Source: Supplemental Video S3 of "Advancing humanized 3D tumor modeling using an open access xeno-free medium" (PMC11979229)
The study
The authors move three human cell types (HeLa, MCF-7 and cancer-associated fibroblasts, CAFs) stepwise from medium with 10% fetal bovine serum to a serum-free, chemically defined medium called OUR medium, and follow their attachment, shape and growth before using them in 3D cultures for drug testing.

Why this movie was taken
To watch the cells live as well as at fixed time points. It shows human CAFs in OUR medium, as a flat 2D culture in a Primaria flask, with no drug. Cells were left to attach for 24 h before filming. Single panel, grey-scale phase contrast from a HoloMonitor M3 microscope with a 10x objective, kept in a 37°C CO2 incubator; no fluorescent markers. The methods state one image every 10 min for 72 h; the file has about 283 distinct frames, so the exact interval is unsure. No clock or scale bar is visible in the frames seen.

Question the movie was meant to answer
How do CAFs behave over time in this medium, in terms of shape, movement, division, cell number and contacts with neighbours?

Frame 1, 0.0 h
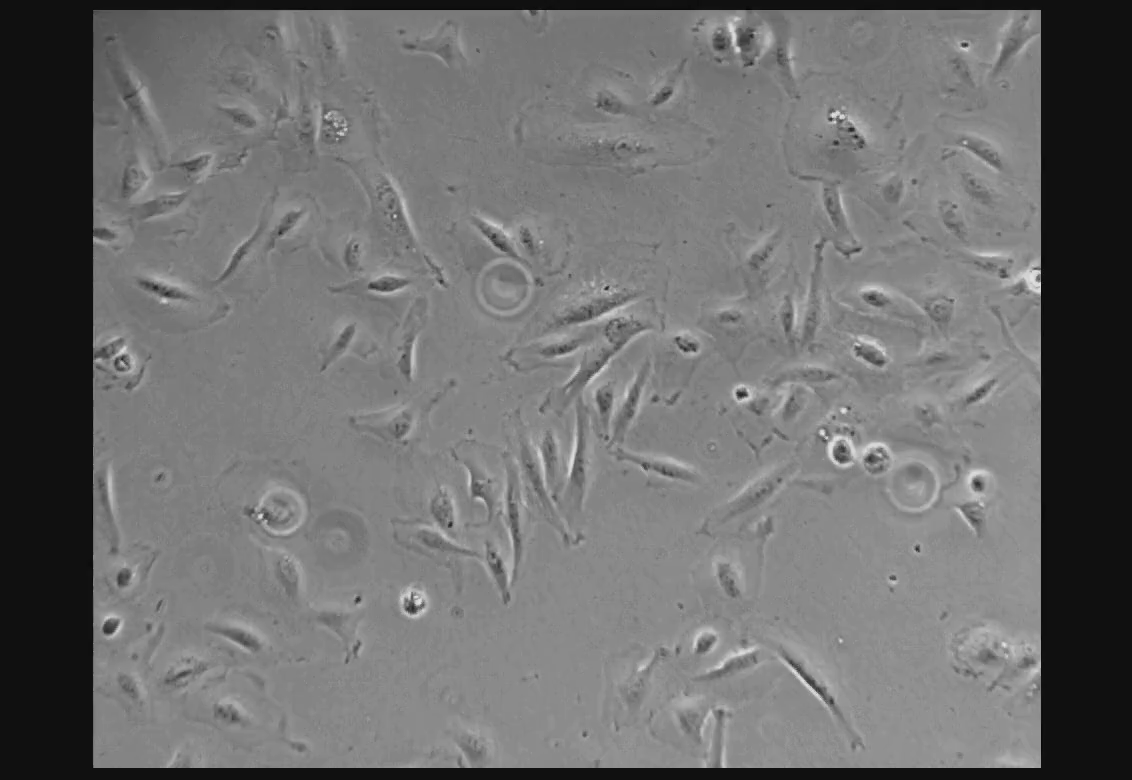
These cells are human cancer-associated fibroblasts, the contractile stromal cells that build and remodel tumour matrix. Fibroblasts generally grip a substrate through integrin-based focal adhesions, push out actin-driven lamellipodia at the front and use myosin to retract the rear, and they need both adhesion and growth factors to enter the cell cycle. Serum normally supplies many of those factors along with attachment proteins such as fibronectin and vitronectin, so the movie tests whether a defined medium, on a charged plastic, can sustain spreading, migration and division.

After 24 h of attachment, most cells have spread and polarised, so adhesion clearly works without serum. The population is mixed: slim spindles with drawn-out tails lie among broad, very thin cells with wide lamellae, one far larger than its neighbours. The culture is subconfluent, with open plastic left to colonise, yet a central group of spindles already lies side by side, probably through contact guidance between neighbours. A few cells are rounded and phase-bright, including two touching each other, which could be newly divided daughters or cells that are detaching or dying; later frames should decide. Several cells hold refractile granules or vacuoles, possibly lipid, lysosomes or ingested debris, suggesting that some are stressed.

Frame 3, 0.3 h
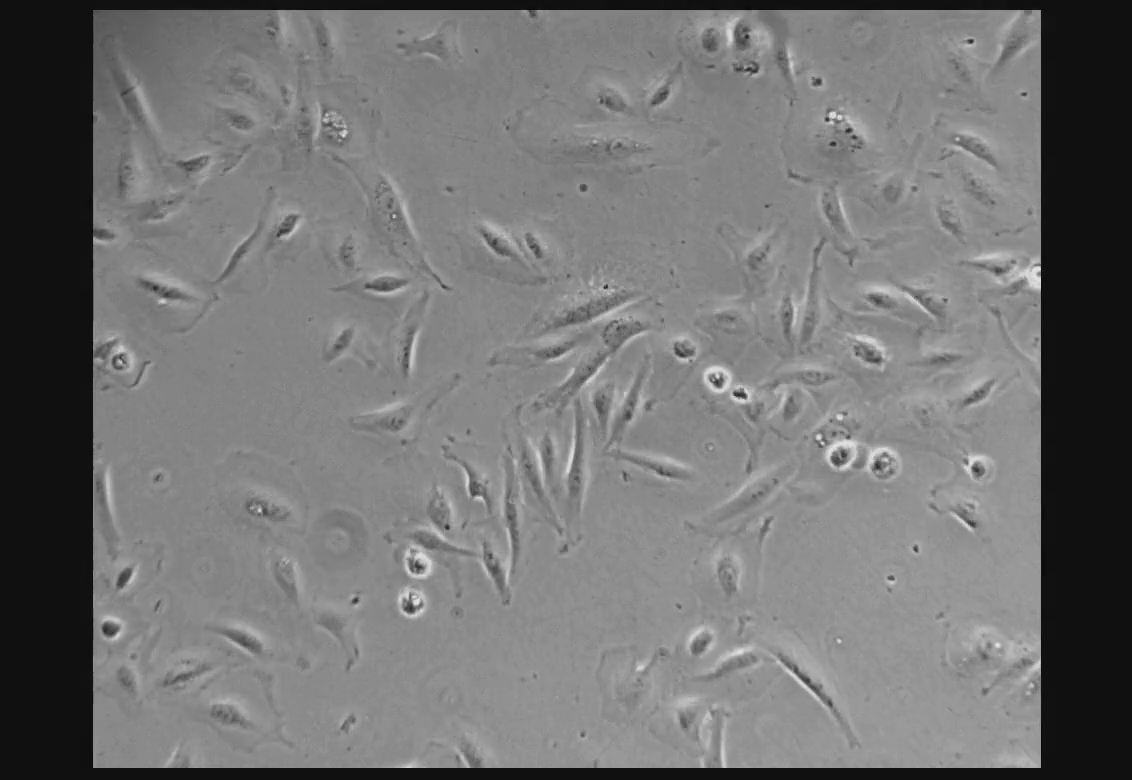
The CAFs are remodelling their edges faster than they are moving their bodies. Over about 20 minutes most nuclei barely shift, while a small angular cell at the edge of the open plastic extends a thin process, and a fan-shaped cell on the opposite side of the culture narrows its lamella into a pointed tail. This fits local actin-driven protrusion and myosin-driven retraction, with adhesions holding the rest of the cell. The central spindles stay aligned, so that contact arrangement is stable on this timescale.

Two rounded, phase-bright cells have appeared, one beside an existing round cell below the spindles and one beside a small dark body. Both arrive abruptly without a spread cell seen rounding up there, so they are probably floating cells that drifted in or settled, rather than mitoses. The earlier round pair now sits slightly apart, but neither partner has flattened, so division remains unproven. A cell near the centre looks more compact, with only a thin trailing process, possibly retracting or beginning to round.

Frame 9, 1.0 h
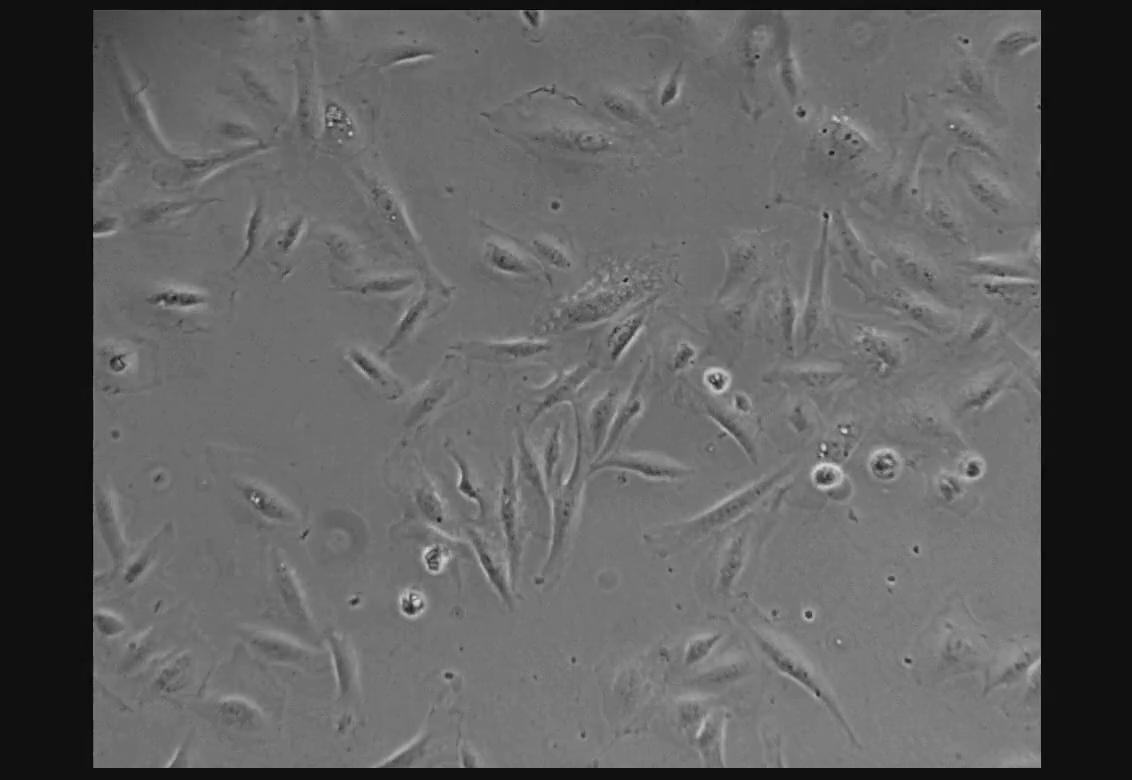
The CAFs have moved from edge remodelling to whole-cell migration, so the defined medium supports cycles of protrusion, adhesion turnover and rear retraction. Beside the open plastic, a rounded-oval cell becomes a polarised spindle and shifts its nucleus, while the small angular cell near the large, thin cell draws out into a slim spindle. Another cell extends a long process to a neighbouring spindle, and one leaves a narrow retraction tail. Within the central group, spindles slide and fan apart without dispersing, so their contacts are loose and changeable.

The granular cell at the top of this group broadens and its vesicles spread out, probably through flattening, though stress is possible. Next to a refractile cluster, a phase-bright round cell keeps a smooth blister and does not respread, suggesting dying rather than division. A crumpled cell nearby loses its thin margin and shrinks against another round cell, probably detaching. No division is clearly resolved.

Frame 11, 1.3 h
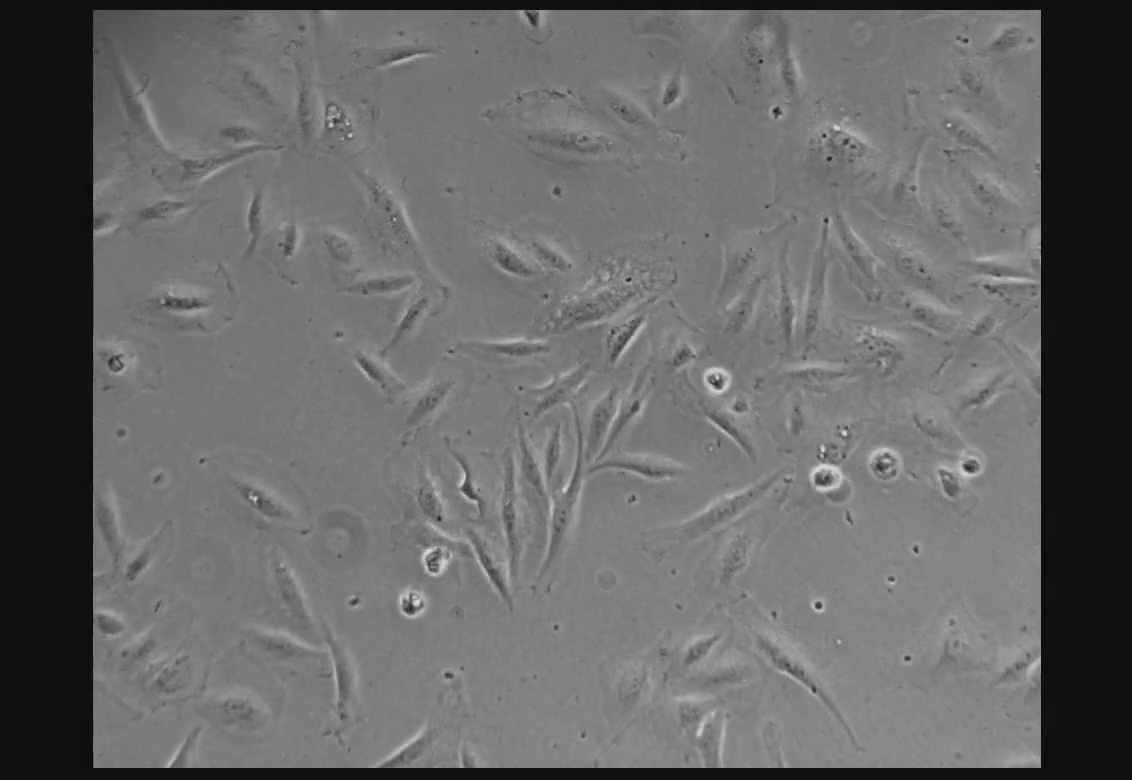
The CAFs are ruffling and probing at their edges while their bodies stay almost in place, so this is edge activity rather than net migration. On the sparse side of the culture, a narrow cell already ringed by a broad, thin lamella raises dark, curled ridges at changing points along its margin over about 20 minutes, and a lone oval cell below it holds a wide, faint margin. Such ruffles usually reflect Arp2/3-driven actin assembly, probably under Rac control, where a new protrusion fails to anchor and folds back before traction can move the body. The central spindles keep their loose alignment.

The large vesicle-filled cell stays flat with its vesicles spread out, and only its edge changes, so its flattening is holding. The crumpled cell has become a compact, angular wedge beside its round neighbour; that shape suggests it still has attachments, so detachment is less certain than I proposed. The blistered round cell and the other bright round cells neither divide nor respread, which still favours poor adhesion or dying over mitosis.

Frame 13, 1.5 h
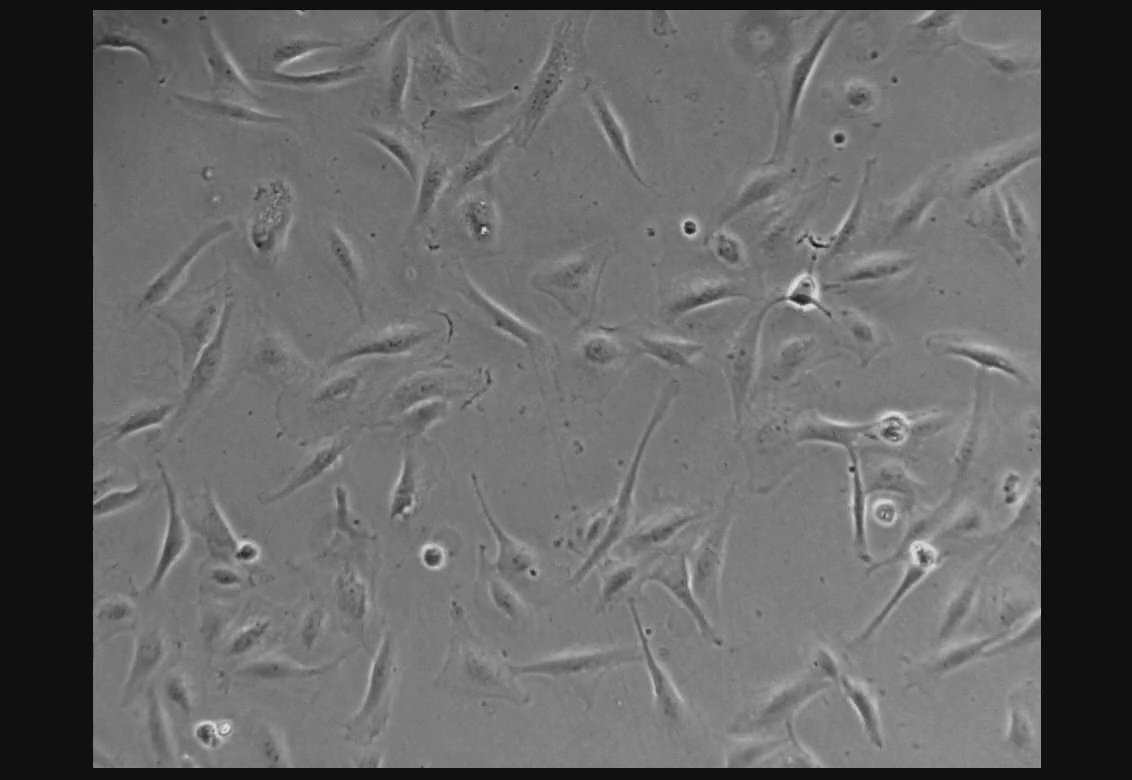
These CAFs cannot be matched to those at 1.3 h: the whole neighbourhood changes in one step, with neither cell shapes nor spacing preserved. Fibroblasts cannot rearrange like that in minutes, so filming probably moved to another field or skipped time. The apparently denser population is therefore not evidence of proliferation, and the fate of the earlier round and crumpled cells stays unresolved.

Within this new group, adhesion is strong, with many polarised spindles and some broad, thin cells. Over the last few minutes nuclei hardly move while margins remodel. Two cells near the centre-left raise sharp, curled edges, probably actin-driven ruffles folding back where new protrusion is poorly anchored. A phase-bright cell tethered to the plastic by several thin processes holds its dark contents in a compact mass, which flattens to one side as the outline turns from round to angular. That fits a mitotic cell held by retraction fibres and starting to change shape, although contractile reshaping is still possible. The other phase-bright cells neither divide nor respread.

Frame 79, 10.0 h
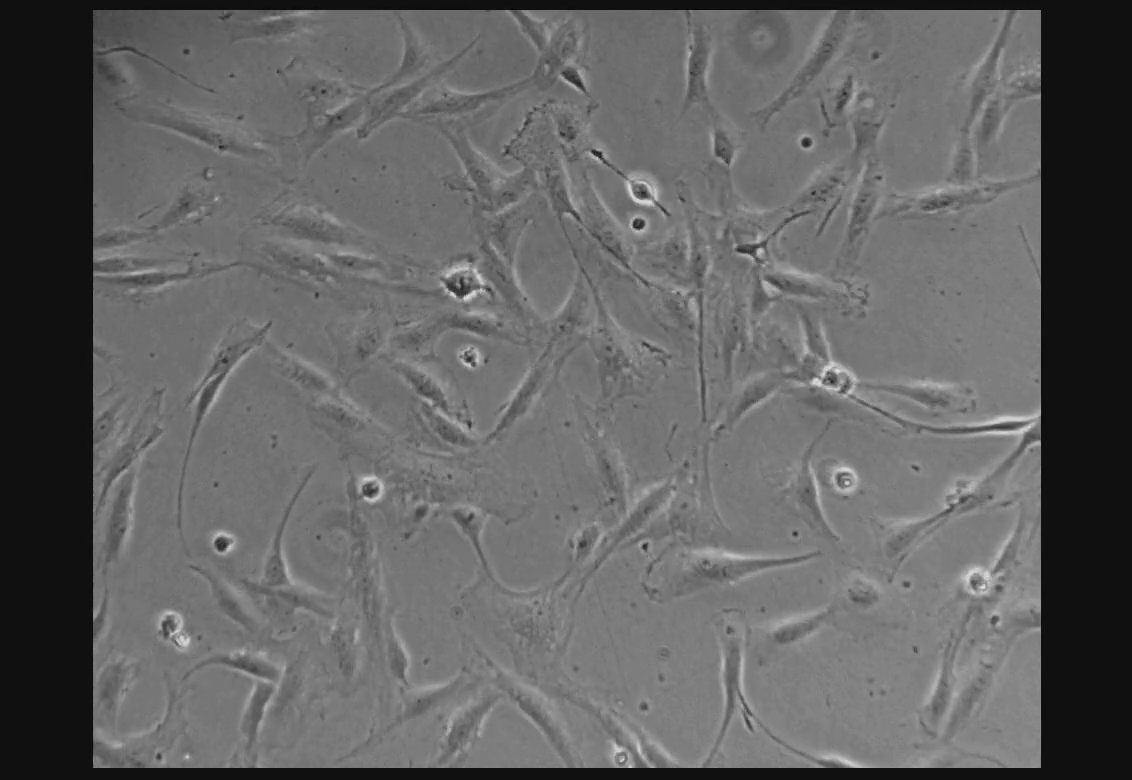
The CAFs have changed from mostly separate spindles into a shifting, partly interconnected stromal mesh, and they divide while doing so. Over 8.5 hours, cells crowd and overlap through the centre while nearby plastic is left bare and its total extent changes little, so migration is extensive but not a uniform spread into free space. Contact guidance and transient adhesions probably bias the paths. Long, thin tails on many cells suggest that rear adhesions release more slowly than actomyosin pulls the body forward.

Two kinds of rounding now separate. Several phase-bright, granular or smooth spheres last throughout without flattening, shifting slowly as spread cells pass; they are probably dying or poorly attached. Other cells round briefly and split. The tethered cell is two bodies by 1.7 h and two flat cells by 2.0 h. A second cell rounds at 1.8 h, is two bodies pressed together inside one bright rim at 2.0 h, as in cytokinesis, and leaves two spreading daughters by 2.4 h. Two more neighbouring cells round, split and respread between 5.4 and 6.9 h. The medium therefore supports mitosis even at low density, although these divisions have not yet visibly filled the field.

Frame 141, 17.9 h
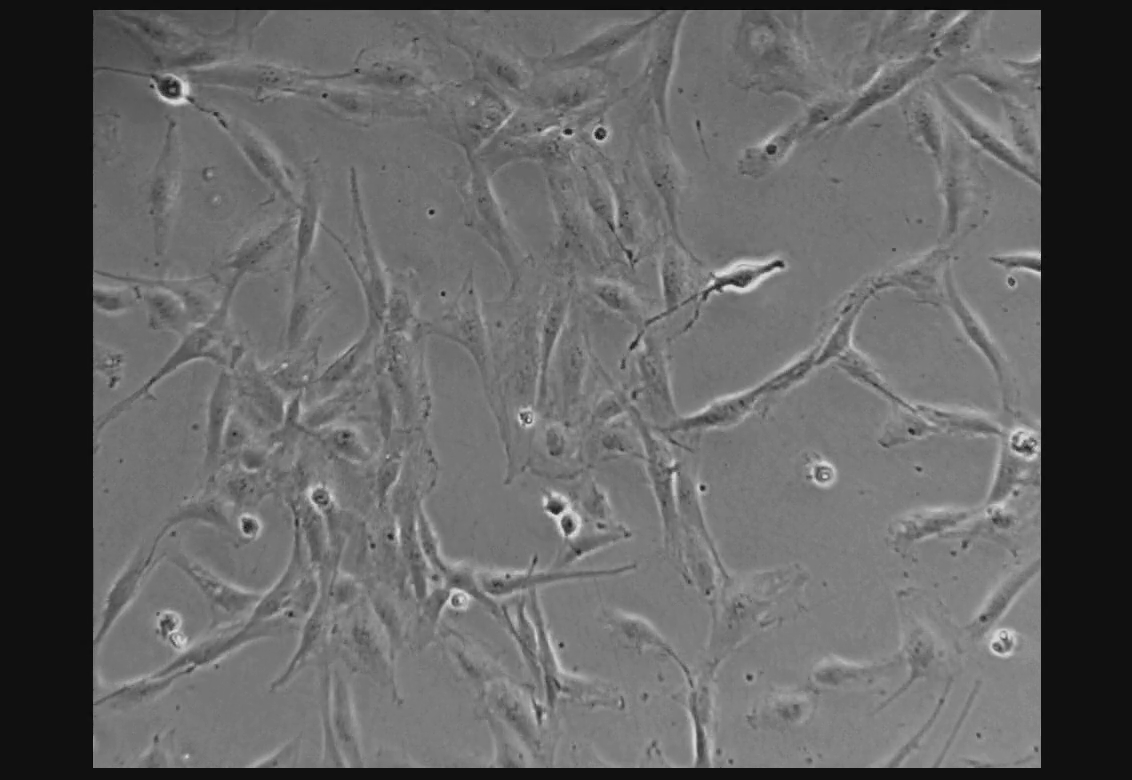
The CAFs keep gathering into cords and clusters instead of dispersing evenly, while dividing within them. Over about eight hours, spindles pile into a dense, overlapping group on one side, while on the sparse side a few cells join end to end into a branched chain bordered by bare plastic. The total open plastic hardly changes, so added cells are crowding rather than filling space. Free space alone evidently does not direct migration; contact guidance, cell-cell adhesion or matrix laid along used paths could hold these arrangements, though no matrix is visible here.

Both tethered bright cells at 10.0 h divide: each is two touching bodies by 10.2 h, and the daughters are flattening by 10.6 h. A spindle in the centre repeats this more slowly, rounding on a thin tether at 15.2 h, splitting end to end at 15.3 h and leaving two flat cells by 16.0 h. The tether is probably a retraction fibre that keeps the mother's adhesions for her daughters. In the centre, a sphere at 17.6 h is a touching pair at 17.9 h. By contrast, several round cells never flatten. One moves with the chain, probably stuck to its neighbours rather than crawling. Local crowding also reflects migration, so the amount of net growth remains unknown.

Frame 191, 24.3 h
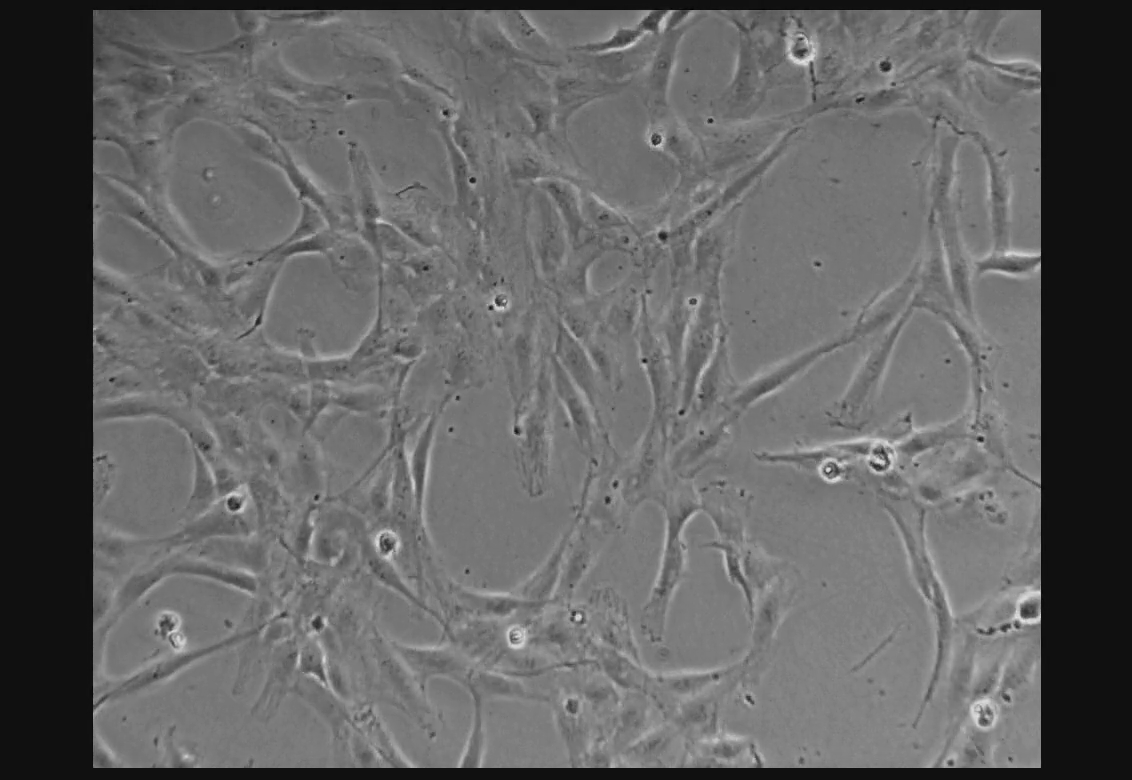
The CAFs draw their cords into a net around rounded patches of bare plastic, and division adds cells directly to the cords. On the base of the large central gap, a cell in the border rounds at 19.7 h, is two bodies at 19.8 h and leaves two bright, thin daughters strung along the rim by 20.4 h, so the border gains a cell without breaking. The gap persists to 24.3 h with smooth, concave margins, and spindles pointing into it barely advance. Cells pulling on one another from anchored ends probably share tension along these borders, though tension is not measured.

Division also continues elsewhere. The bright pair at 17.9 h moves apart by 18.4 h and leaves two spread cells by 18.9 h. A spindle on the rim of another gap rounds at about 23.4 h, splits lengthwise by 23.5 h and flattens by about 24 h. Open plastic, steady until about 20 h, now begins to shrink, by roughly a fifth, so spreading and new cells are starting to outpace crowding. The persistent spheres remain unspread; one that lay alone in the side gap is picked up by a chain cell at about 18.9 h, and two then ride on the side chain, probably as adherent dying cells.

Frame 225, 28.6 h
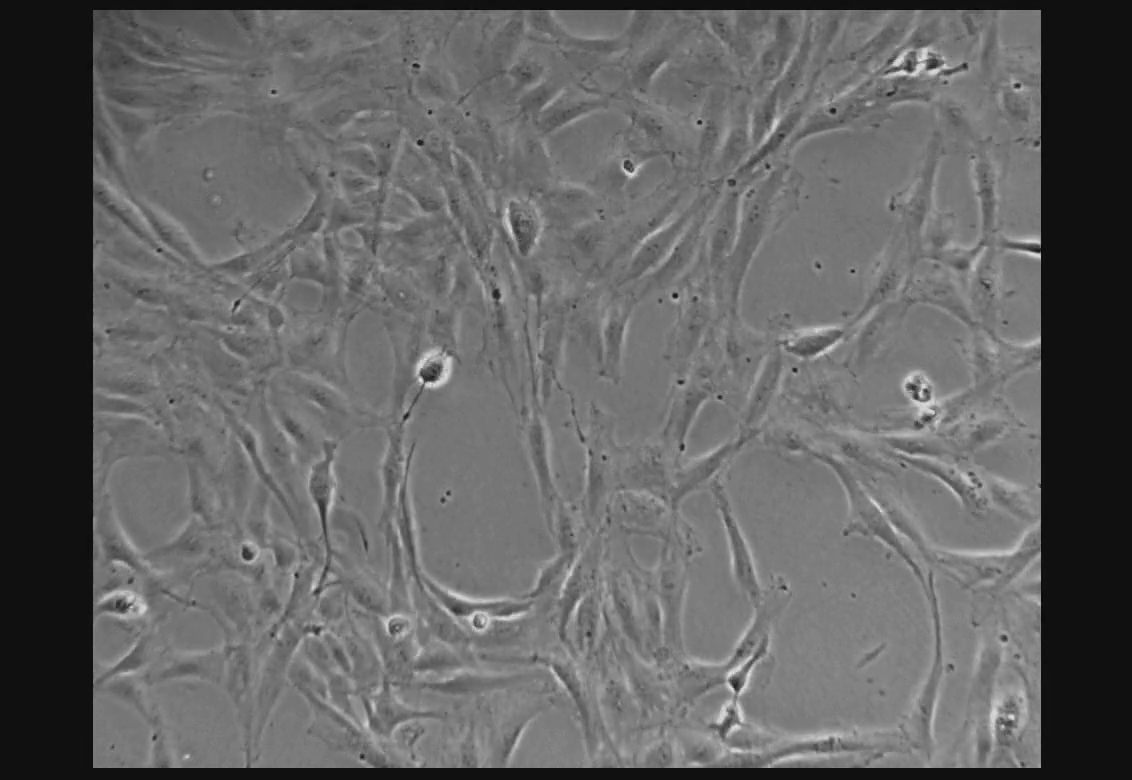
The CAFs are now filling the net, partly by dividing across its gaps. New strands bridge the open plastic: the side chain's free tip joins the central mass between 25.7 and 26.4 h. In the large central gap, a spindle pointing into the opening rounds at about 26.0 h on its thin processes, is two bodies in line at 26.3 h, and its daughters stretch end to end until the lower one reaches the border by about 27.2 h. Division along the cell's long axis thus lengthens the strand and narrows the gap. One of the smaller round gaps nearly closes as cells spread into it, so tension along the borders slows colonisation without preventing it. Open plastic falls by roughly another quarter over this interval.

Transient bright bodies now appear often and at scattered sites, many holding thin or beaded processes, as cells do when they round for mitosis while anchored. Below and beside the gap, single round cells at 25.8 to 26.4 h become pairs and then spread, curved cells by about 27.3 h; a tethered round cell at the gap's base at 27.8 h is flat again by 28.2 h. The long-lasting spheres stay unspread and shift with the strands.

